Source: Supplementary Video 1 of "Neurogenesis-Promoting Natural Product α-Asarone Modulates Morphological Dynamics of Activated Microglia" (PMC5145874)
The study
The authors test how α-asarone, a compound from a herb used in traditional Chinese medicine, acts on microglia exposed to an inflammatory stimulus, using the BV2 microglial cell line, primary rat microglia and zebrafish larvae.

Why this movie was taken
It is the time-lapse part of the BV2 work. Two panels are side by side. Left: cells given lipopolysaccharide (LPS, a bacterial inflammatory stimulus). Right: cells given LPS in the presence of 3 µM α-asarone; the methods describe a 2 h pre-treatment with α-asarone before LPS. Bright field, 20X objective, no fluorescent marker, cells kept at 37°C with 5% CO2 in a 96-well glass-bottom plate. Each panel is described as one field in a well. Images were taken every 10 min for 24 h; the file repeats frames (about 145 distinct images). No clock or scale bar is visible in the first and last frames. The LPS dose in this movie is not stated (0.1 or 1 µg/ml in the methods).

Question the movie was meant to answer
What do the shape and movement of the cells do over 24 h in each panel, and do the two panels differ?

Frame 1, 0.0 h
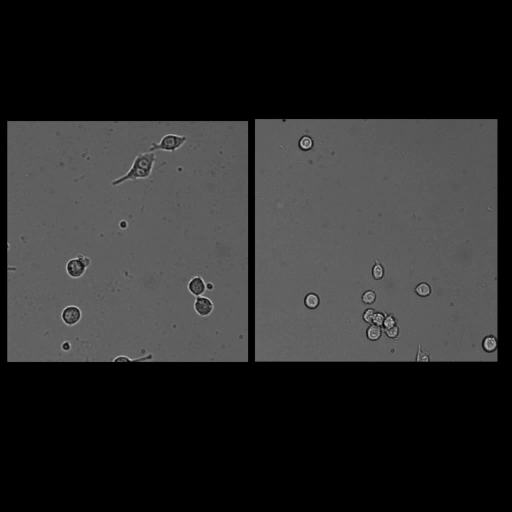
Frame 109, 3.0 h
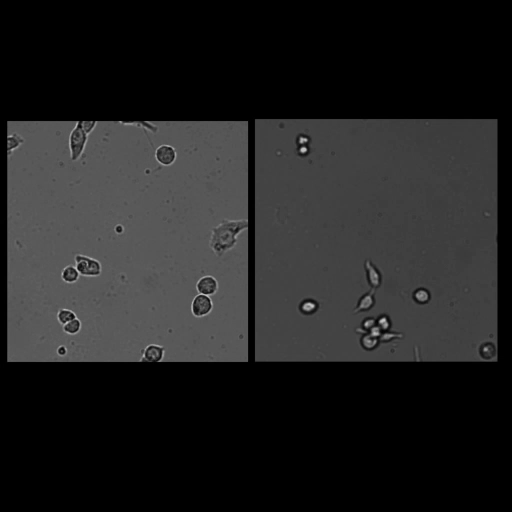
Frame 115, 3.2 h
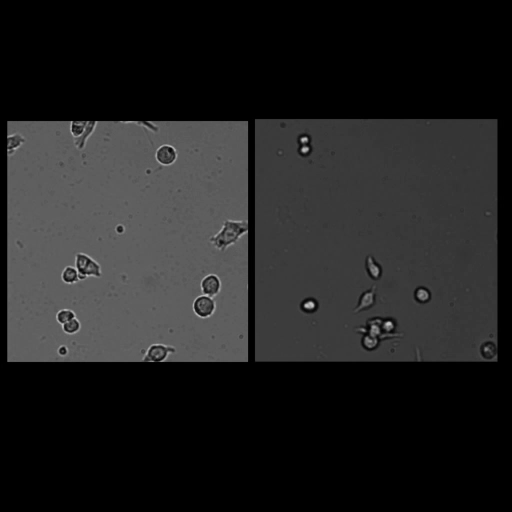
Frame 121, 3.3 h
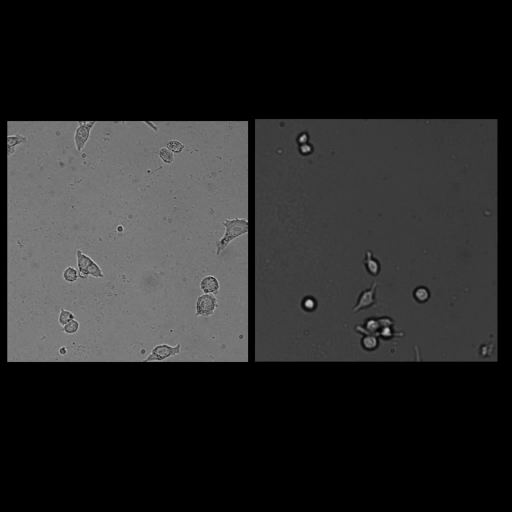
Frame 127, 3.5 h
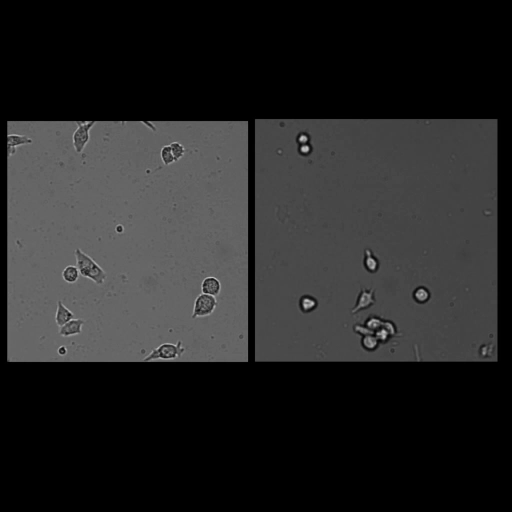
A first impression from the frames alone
Round treated cells look smaller than round LPS-only cells from the first frame. Seen: at 0 h, and again when cells are spherical just before division (LPS-only at about 3.0 h, treated at about 6.8 h), round treated cells appear clearly smaller in diameter than round LPS-only cells. Daughters show the same tendency. My notes compared outline and circularity, not the size of spheres. Established: cells of one line entering mitosis should have broadly similar volumes, so they serve as an internal ruler. Inference: either the panels were scaled or cropped differently, which would bias visual comparison of spreading and movement, or the treated cells are truly smaller through growth, osmotic state or an effect of the 2 h pre-treatment. The difference is present at 0 h, so it cannot have arisen during the recording. Focus and halos change the apparent edge, so this is a visual estimate.

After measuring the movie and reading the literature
Opposite focus exaggerates a size difference between cells
Round cells in the α-asarone panel look much smaller largely because the two panels were recorded on opposite sides of focus for most of the film; the panels share one scale, and a smaller gap of roughly 3-13% may remain, whose cause this film cannot show.

The first reader noticed that round BV2 cells given α-asarone plus LPS look smaller than those given LPS alone, from the first image. The look is real, but much of it comes from focus, and what is left is small and unexplained.

The decisive test, cell volume in replicate and untreated wells, cannot be made from one film with one field per condition.

Scale is not the reason. Both panels carry the same fixed dust pattern: 67 specks coincide, against 1-8 by chance, and the scale ratio is 1.007-1.009.

Contrast is opposite. Before frame 595 the LPS panel is on the dark side of focus in 99 of 99 distinct frames and the treated panel on the bright side in 94 of 99. The eye compares an LPS disc of about 16 px, or 21 with its rim, with a treated core of about 11 px, a gap of about 30%. When the LPS panel's own focus flips, its cells become smaller-looking bright cores; a sphere model reads 2 of 2 of them as 10-14% smaller and one inert particle as much smaller. A simulated fixed sphere behaves likewise.

Does anything remain? Outer edges are nearly equal: 16.3 versus 15.8 px at frame 1 (4 cells each), and 17.7 versus 18.1 px before division (9 versus 8 events, p=0.48). But this is not neutral evidence. In the one LPS cell measured cleanly through the flip, the outer edge grew from about 16.0 to 17.4 px, so equal edges in opposite focus suggest treated cells perhaps 8% smaller. With focus matched, results disagree: the edge gives 3-4%, not significant (9 versus 17 and 7 versus 28 cells); the sphere model gives 13% (17 versus 11 entries, p=0.002); daughter spacing gives 12% (5 versus 7 events, p=0.07). The model sample was hand-picked and cell-cycle stage was not matched; two of nine LPS pre-mitotic events are unusually large cells. I put a true deficit in this field at about even odds, and a drug effect much lower.

The paper does not report sphere size. It shows lower area with α-asarone after LPS (Figs 1C, 3H), but its 0-1 h data run, if anything, the other way (Fig. 2C). That bright-field intensity inside cells changes with focus is established (PMC2760782). The practical message is that sizes should not be compared by eye between these two panels.

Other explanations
1. Different scaling or cropping. AGAINST: 67 matched specks, scale within 1%, assuming the same 20X objective as in the Methods. About 2% likely.

2. Treated cells in this field are truly somewhat smaller, in addition to the focus effect. About 50% likely. FOR: model 13% (17 versus 11 entries, p=0.002); daughter spacing 12% (5 versus 7 events, p=0.07); outer-edge correction of about 8% from 1 cell. AGAINST: focus-matched outer edge only 3-4% smaller and not significant (9 versus 17; 7 versus 28); the model is biased by focus sense (particle control); the one LPS division in bright-core focus gave a spacing of 10.2 px, the treated value; the largest treated pre-mitotic sphere (model 15.0-17.2 px) matches LPS ones. Cause not testable: compound, growth, osmotic state or local sampling.

3. Sampling. The LPS field has unusually large round cells (19-21.6 px; one breaks into several lobes), in 2 of the 9 pre-mitotic events, and daughters and dying cells are mixed into the treated sample. Likely a contributor to rival 2's numbers; about 40%.

4. Cells at different heights, so that defocus differs by cell. Plausible; untested.

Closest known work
PMC2760782 (opened) is nearest for the main explanation: in bright-field macrophage images, intensity inside cells varies with focus while background stays nearly constant, and halos are named as a possible segmentation error. Same principle; it uses deliberate focus stacks and does not compare treatments.

PMC5145874 (source, opened) is nearest for the biology: α-asarone lowers the area of LPS-treated cells after 24 h. It does not report sphere size, a difference at time zero or a focus mismatch.

PMC10604055 and PMC8535941 (search results only, not opened): BV2 cells with LPS; no sphere size in the abstract openings.

Left as new: only the caution that this video's panels are oppositely focused, and an unattributed possible residual.

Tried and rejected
Panel scale mismatch: rejected.

Fixed-position radial profiles: values near 8 px are tracking failures.

Focus slope from successive frames: too weak to use (r -0.17 and 0.04).

Model fit across opposite focus: about 13 versus 17.5 px, 25% smaller treated cells. Not used as an absolute measure, since 2 of 2 LPS cells and the particle also shrink on the flip; some particle and cell fits were wild. A first attempt failed on a coding error.

Reading equal outer edges as equal size: withdrawn after the outer edge grew on the flip. The second and bottom clustered cells gave unstable edges (14.5-17.8 and 11.4-18.6 px) and were not used.

Daughter spacing: one LPS pair (L76,15) failed and was dropped.

